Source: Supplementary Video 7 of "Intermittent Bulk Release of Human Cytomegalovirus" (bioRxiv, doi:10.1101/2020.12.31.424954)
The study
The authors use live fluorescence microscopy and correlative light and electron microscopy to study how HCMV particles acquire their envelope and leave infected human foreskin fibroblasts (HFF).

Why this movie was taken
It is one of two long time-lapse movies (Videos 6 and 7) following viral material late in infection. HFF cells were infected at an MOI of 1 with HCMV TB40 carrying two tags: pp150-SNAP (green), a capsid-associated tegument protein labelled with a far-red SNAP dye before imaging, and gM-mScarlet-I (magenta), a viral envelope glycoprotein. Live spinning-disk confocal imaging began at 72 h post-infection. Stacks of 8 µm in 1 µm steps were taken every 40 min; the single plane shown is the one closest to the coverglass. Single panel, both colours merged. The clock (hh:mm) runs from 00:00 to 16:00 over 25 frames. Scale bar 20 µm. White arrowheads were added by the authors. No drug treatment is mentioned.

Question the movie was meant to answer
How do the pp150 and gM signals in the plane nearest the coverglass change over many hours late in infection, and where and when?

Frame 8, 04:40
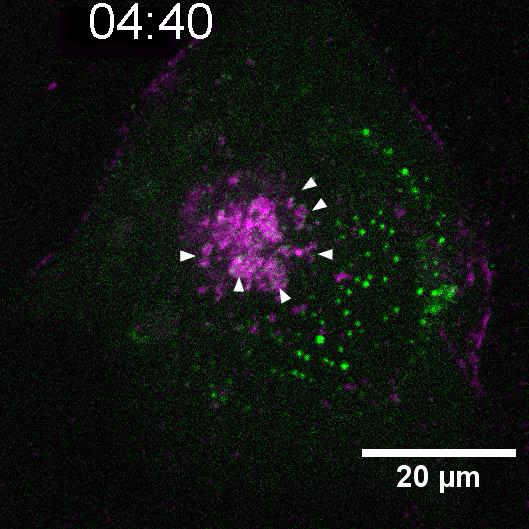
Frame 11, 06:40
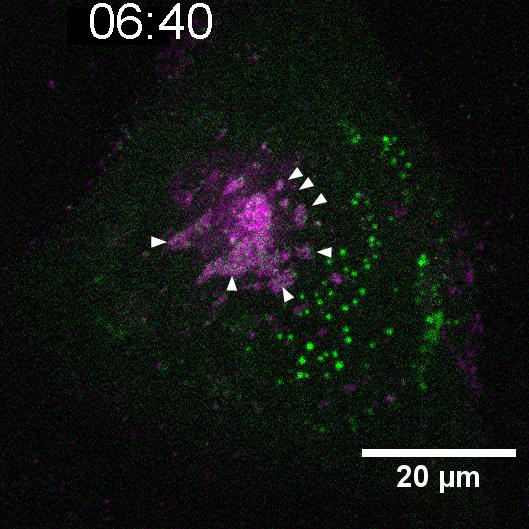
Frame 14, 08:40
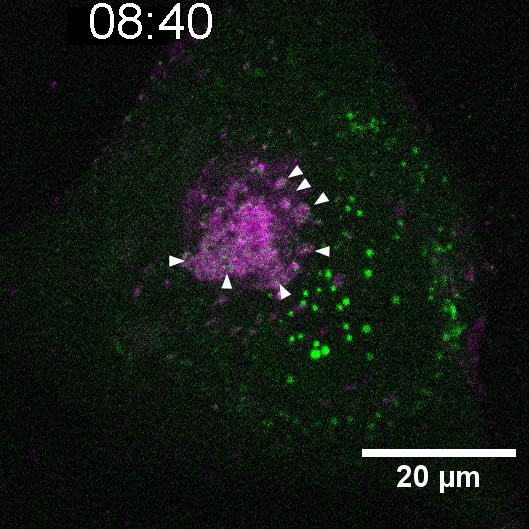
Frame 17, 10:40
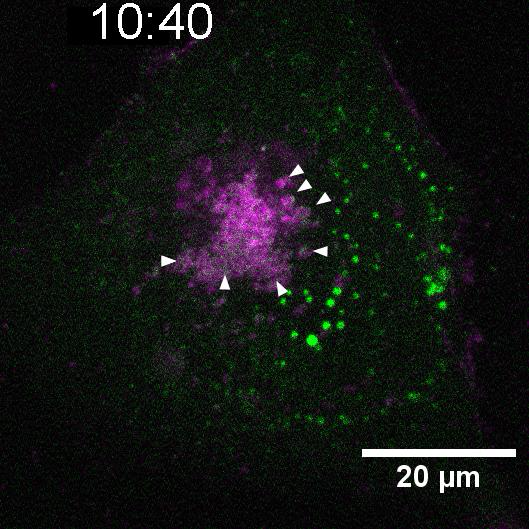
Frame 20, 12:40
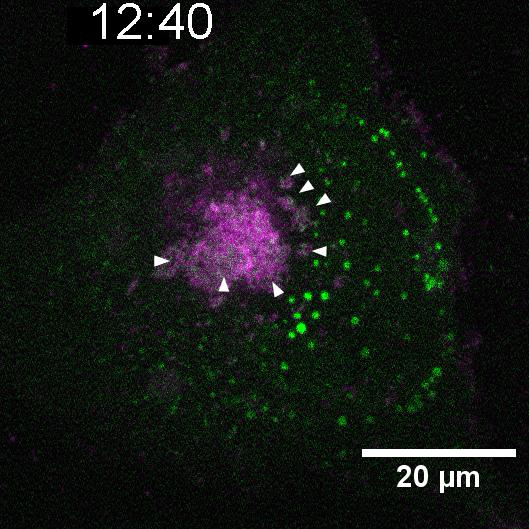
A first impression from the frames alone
Arrowed bodies stay anchored while the compartment pulls away, and shift from gM-rich to relatively pp150-rich. Seen: from about 04:40 to 16:00 these bodies keep within about half a micrometre, a gap opens between them and the core near 12:40, and they turn pale or pp150-dominated, one with an irregular ring or C shape. gM on the glass fades strongly too, so bleaching explains much of the change. Established: HCMV particles form in large numbers in assembly-compartment membranes and leave by exocytosis. Inference: they behave like material cut off from gM resupply, either virus held under the cell or a tethered compartment that no longer exchanges membrane. Ring forms could be a limiting membrane or particles at the rim of a flattened deposit.

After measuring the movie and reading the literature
Released virus patches stay put and fade
Four arrowed bodies beside the viral assembly compartment stay in place for hours and shift from magenta towards green, most likely because they are virus deposits under the cell whose magenta label bleaches without being replaced; the steady green is not fully explained.

Late in infection, cytomegalovirus particles collect in an assembly compartment beside the nucleus. The authors propose that large multiviral bodies open onto the underside of the cell and leave patches of virus, which they call extracellular viral accumulations. The first reader saw arrowed bodies stay put while the compartment withdrew, and turn from magenta to green.

What cannot be tested comes first: this movie has no fusion or surface marker, no photobleaching recovery, no electron microscopy of these bodies and no independent standard for pp150 fading.

The anchoring is real. Three of four bodies stay within about half a micrometre and the fourth within 0.75 µm, although one template match for body D was unstable. The gap was already open before 08:40, filled as the core spread, and reopened at 12:40.

The pp150/gM ratio rises in four of four bodies, but gM remains the larger number in each. Only body D fades throughout. Body A keeps its gM until 12:00, and B and C gain it first. So 'cut off from resupply' fits one of four from the start and all four after about 12:40.

Is the fading bleaching? Among 77 automatically chosen static gM spots, 76% of the signal survives from f20-22 to f23-25 (CI 68-83%); three of four bodies fall inside that range and B is just below (67%). The core barely fades, presumably because new gM arrives (inference). Against this, the one spot used outside the cell fades more slowly than the bodies over f19-25, though faster before, and the 77 spots may themselves be deposits.

Video 6 offers a cell-free comparison. On glass not covered by the cell, gM falls more than pp150 in 19 of 24 deposits, 0.51 against 0.66 kept. Without the filter the difference is small (25 of 37; 0.47 against 0.52), and some large deposits fade equally. Unequal fading of the labels is therefore real without a cell, but smaller than the shift in the main movie, where pp150 does not fall in three of four bodies. That part is unexplained.

The source paper shows this same cell to 09:20 (Fig 3C), says such patches do not diffuse and are left behind, and supports release in other cells by CLEM, a CD63-pHluorin flash and absence of CD63. The nearest opened paper is its published version, PMC9352052. What is left is a colour drift, probably mostly technical. I hold the extracellular identity at about 80%, and identity plus bleaching at about 65%. All of this concerns four bodies in one cell, with one supporting movie.

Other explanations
1. Tethered intracellular compartment, no longer exchanging membrane: about 15%. For: fixed position, no fusion marker. Against: paper's CLEM, TIRF and CD63 data on such patches; 7 of 7 equivalent deposits in Video 6 hold position and several remain after the cell leaves.
2. True change of content (gM leaving the opened body, or pp150 being added) on top of bleaching: about 20%, and compatible with EVAs. For: pp150 rises or stays flat; B pp150 x1.95; shift larger than on bare glass. Fig 4C shows gM and pp150 falling together at fusion, to plateaus, within 350 s, which argues against selective gM loss on that time scale. Main-movie gM loss needs no extra cause.
3. Focus or core overlap: contributes. It probably explains the f14-19 filling of the gap and part of the f19-20 drop in A; it does not explain pp150 staying flat while gM falls after f20.
4. Ring as limiting membrane or particles at a rim: not supported at this resolution.

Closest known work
PMC9352052 (opened, passages; published version of the source): same movie and same fixed deposits left by cells; lacks, in the passages read, the hours-long colour change. PMC10883806 (opened, passages): HSV-1 particles leave singly and build up at preferred sites, with later fluorescence loss attributed partly to bleaching; different virus, and it reports no bulk release. PMC10766366 (opened, passages): review describing CMV bulk release with particles attaching to the plasma membrane; no colour data. Left as new: only the colour drift and its bleaching comparison, of technical interest.

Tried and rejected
Centroid track of A (jumped to B). Moving bright pp150 puncta as a bleaching standard. The outside spot as a pp150 standard (pp150 about zero). My first draft relied on a few hand-picked reference spots and two Video 6 deposits, and said A was cut off from the start; the 77-spot and bare-glass tests replaced the first, and A's flat gM to f19 contradicts the second. The unfiltered Video 6 set (25 of 37) mixes in cell fragments that leave, shown by late values near zero in both channels, so the never-covered set (19 of 24) is preferred, but both are reported. Saturated pixels exist, so ratios are relative.

